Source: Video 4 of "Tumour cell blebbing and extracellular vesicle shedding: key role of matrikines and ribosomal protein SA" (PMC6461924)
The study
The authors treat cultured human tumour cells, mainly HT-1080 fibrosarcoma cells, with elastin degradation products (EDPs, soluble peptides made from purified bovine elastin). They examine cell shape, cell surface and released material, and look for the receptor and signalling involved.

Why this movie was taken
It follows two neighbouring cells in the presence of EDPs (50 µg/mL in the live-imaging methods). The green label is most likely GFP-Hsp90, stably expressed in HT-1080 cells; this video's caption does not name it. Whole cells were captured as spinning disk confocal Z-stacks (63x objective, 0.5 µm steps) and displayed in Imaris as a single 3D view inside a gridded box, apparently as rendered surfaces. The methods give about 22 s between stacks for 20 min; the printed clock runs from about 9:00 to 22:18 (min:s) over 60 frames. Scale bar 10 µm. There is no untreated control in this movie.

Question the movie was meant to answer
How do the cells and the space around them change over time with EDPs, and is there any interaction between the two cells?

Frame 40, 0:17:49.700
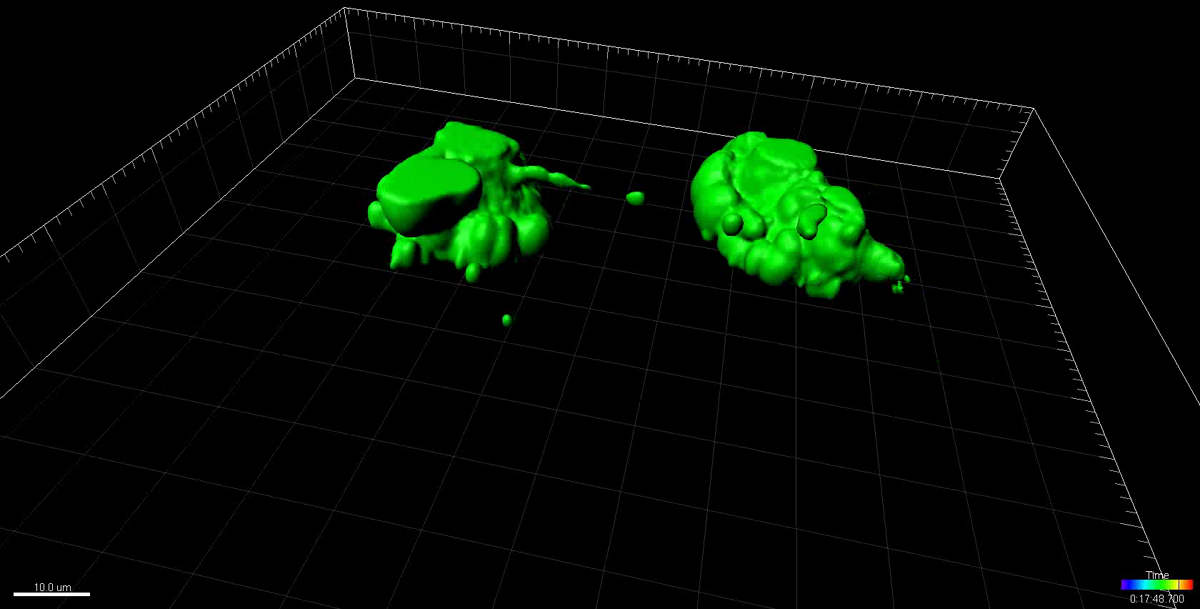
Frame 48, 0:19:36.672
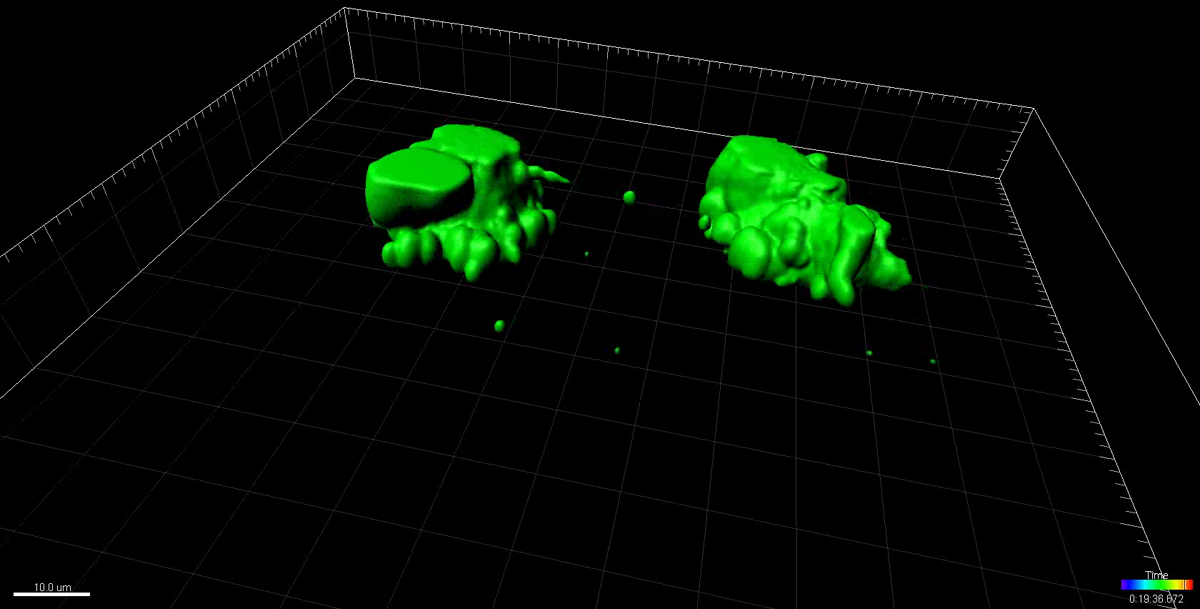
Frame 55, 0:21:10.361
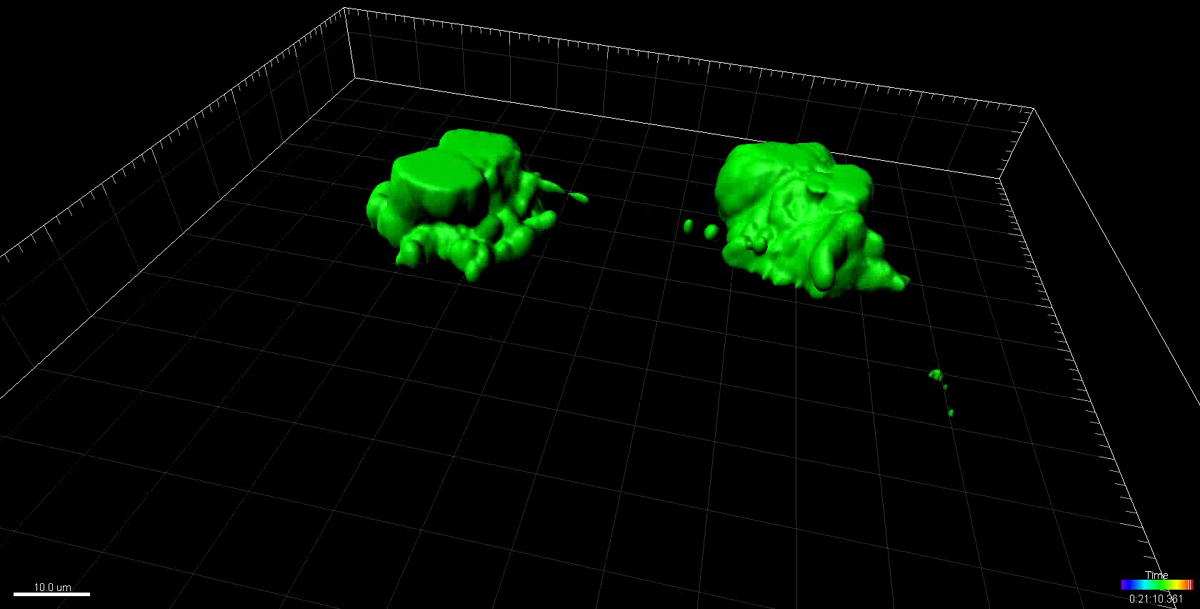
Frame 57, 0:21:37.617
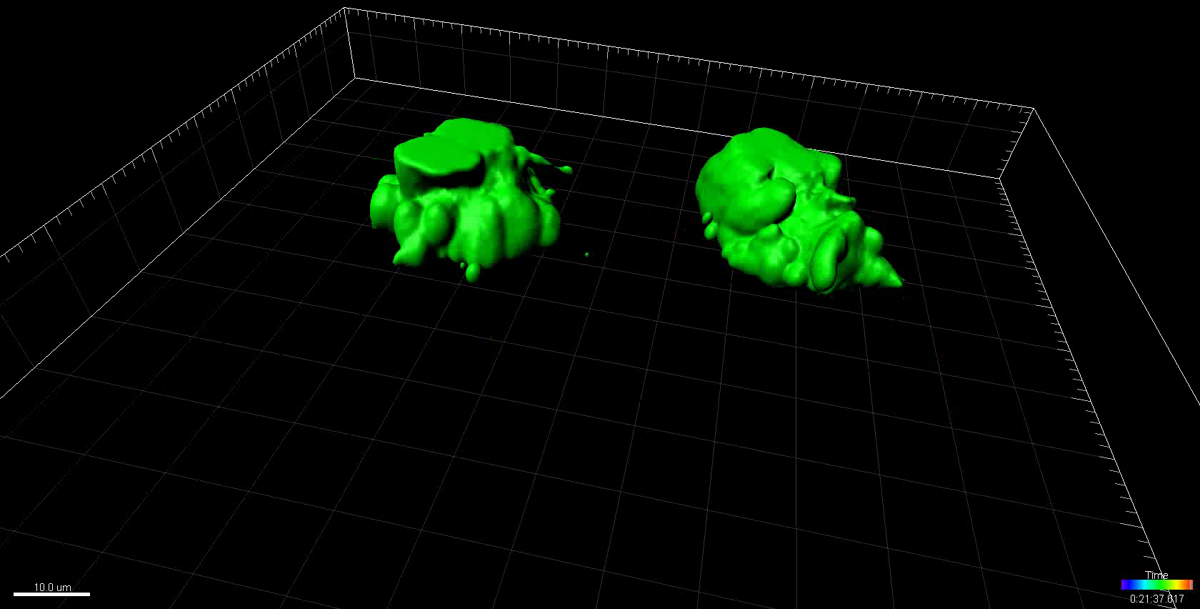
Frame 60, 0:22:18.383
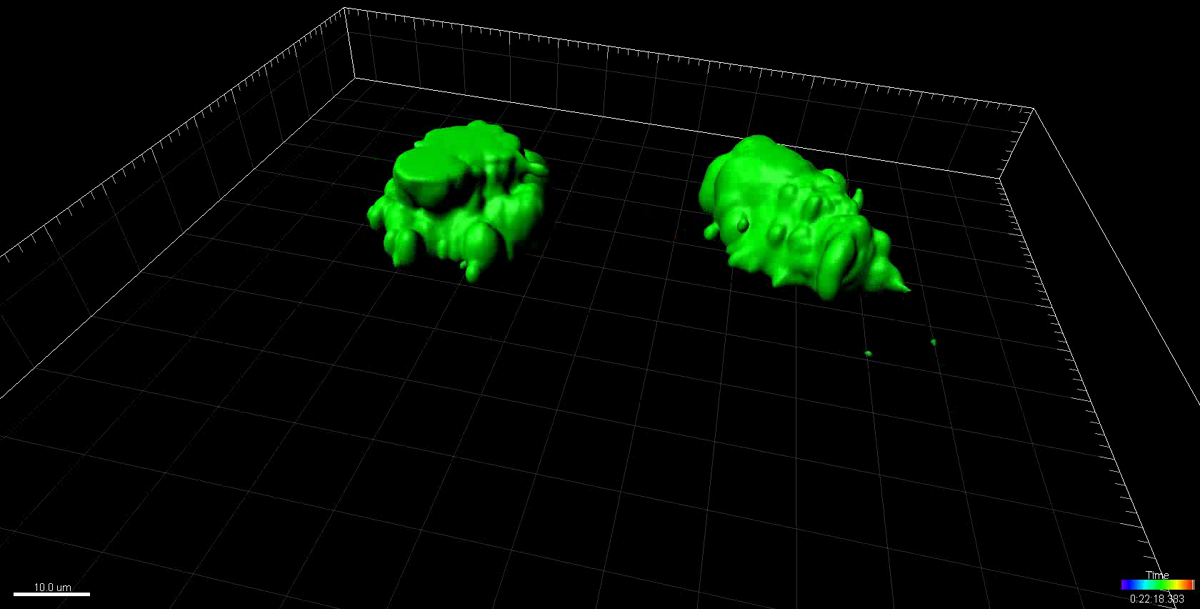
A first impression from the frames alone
Bodies travel far too smoothly to be floating free, so something is holding or guiding them. Seen: the third body (about 1.6 µm) advances by a similar step in each sampled interval, about 1 µm per 13.5 s, with little sideways jitter. The first body (about 3 µm) stops almost completely at 13:16-13:29 and again around 14:37-14:51, then moves on. The small body below the left cell follows one smooth, slowly bending path for over 11 min in much smaller steps. Established physics: by Stokes-Einstein, a free particle 1-3 µm wide in watery medium should wander roughly 2-4 µm per axis in 13.5 s. A nearby wall would reduce this but not abolish it. Inference: none of these bodies is simply suspended. They are tethered, riding on an unlabelled fibre or membrane tube, in contact with a surface, or in a very viscous matrix. This weakens the notes' repeated fallback of plain drift.

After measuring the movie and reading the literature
Shed bodies cross between cells without floating freely
In one pair of tumour cells, three of four bodies a few micrometres wide that separated from one cell's arm advanced to its neighbour without a single backward step, too steadily for free floating, so something unseen, perhaps a thin membrane thread or the dish surface, probably holds them.

Two blebbing fibrosarcoma cells face each other across a gap of about 20 µm, and the left one holds a thin arm out to the right. The first reader argued that bodies crossing the gap move too steadily to be floating. The decisive tests, a membrane dye, the raw stacks and beads of the same size, do not exist here, and there is only one cell pair.

Four bodies separate from the arm; three reach the right cell and the fourth is not followed across. Those three make no backward step in 40. The third moves 1.53 ± 0.37 µm per 13.5 s, and the first really does pause. The result does not depend on the tracking gate, and static specks jitter less than 0.1 µm.

Parts of the description fail. Sideways jitter is not small: 0.6-0.8 µm, larger than the third body's along-path variation, and it cannot by itself exclude diffusion beside a wall. Nor is there one tight lane: the second and third bodies agree to 1 µm, but the first runs about 2 µm away.

The along-path motion carries the argument. A free 1.6-3 µm sphere should scatter 2.4-3.3 µm per axis per interval. After each body has lost its tail, the scatter is 0.24-0.48 µm. Wall-slowed diffusion gives P below 0.001 for each, and below 0.003 across plausible scales; a bulk medium would need 25-180 times the viscosity of water. The body below the left cell creeps the other way, against one common current. So these three bodies are very probably not freely suspended.

What holds them is untested. The second body keeps a tail aimed at the arm and a dotted bridge as it separates, and all three shrink in transit while the small body does not. A thread below the render threshold fits. The paper's S Fig 2 shows, by eye, a faint line between two blebbing cells and an arm with a bulbous tip. Creeping on the glass or capture by an unseen filopodium remain possible.

None of five other movies repeats the directed travel. Video 7's specks are simply stuck.

The paper presents this movie as communication by shed vesicles; I found no motion analysis. Fig 2a marks one body over '132 s', though its panels seem to span about 13 min (by eye). Large vesicles travelling along neurites at similar speed are known. This is a new case of a known kind, with n = 3 bodies.

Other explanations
1. Creeping, rolling or weakly stuck on the coverslip (~0.22). For: such bodies should sink (0.06-0.2 µm/s at an assumed density excess); 11 of 11 long-tracked Video 7 specks are fixed; B1's 2 µm lane offset. Against: steady directed advance has no known driver.
2. A bulge travelling in one intact tube, not a released vesicle (~0.25, overlaps the thread reading). For: B2 tail, bridge, shrinkage. Against: tail clear and lasting in only 1 of 3; late bodies are round and far from the visible tip.
3. Reeled in by an unseen filopodium of the right cell (~0.15, overlaps). For: all three end at its edge, where another body is parked at (710,230). Against: none visible.
4. Free bodies in slow flow (~0.05). Against: S goes the opposite way; static specks; along-path scatter too small.
5. Very viscous or gelled medium (~0.05). Would need 25-180 times water; live imaging was on dishes/coverslips, the collagen assay is separate.
6. Rendering or stage artefact (~0.03). Static specks hold to 0.1 µm; no repeated frames.

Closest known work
Nearest: PMC8275823 (opened, passages). Large astrocyte vesicles move along the outside of neurites at a mean 0.126 µm/s (0.011-0.412); others are tethered with restrained Brownian motion. Same: large vesicles, directed travel, similar speed (here ~0.07-0.11 µm/s). Differs: visible neurite track, many vesicles, placed by tweezers. Left as new: successive bodies from one arm of an elastin-peptide-treated tumour cell reaching a neighbour, track unseen, n = 3 in 1 pair.
PMC11257967 (opened, passages): review; protrusion-derived vesicles often do not travel freely, tips bind the recipient before being cut, beads-on-a-string precursors. Same concept, no such track.
PMC11906356 (opened, passages): blebbisomes freed when a connecting nanotube is severed; migrasomes on retraction fibres. Differs: ~10 µm, self-motile, released by retraction.
PMC6334941, PMC5591308, PMC11900186 (abstract openings only): tether transport, nanotubes between breast cancer cells, tube bulging under tension.

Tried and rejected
Stage drift: static specks hold still. Repeated frames: none. Uniform flow: S moves the other way. Tracker gate creating smoothness: tracks identical at 22, 35, 50 px. Scale error: conclusion survives 5.5-7.6 px/µm. Attached phase creating smoothness: effect is stronger after it is removed. Cross-path jitter as proof: too weak. One tight lane for all three: rejected, B1 is offset ~2 µm. Faint thread in mid-gap of the movie: none seen, uninformative. Video D as a free-bead control: tracker reliable only to about frame 29, scale borrowed from S Fig 4. Global bleaching for the shrinkage: S does not shrink; but focus or threshold effects on B1-B3 were not excluded.

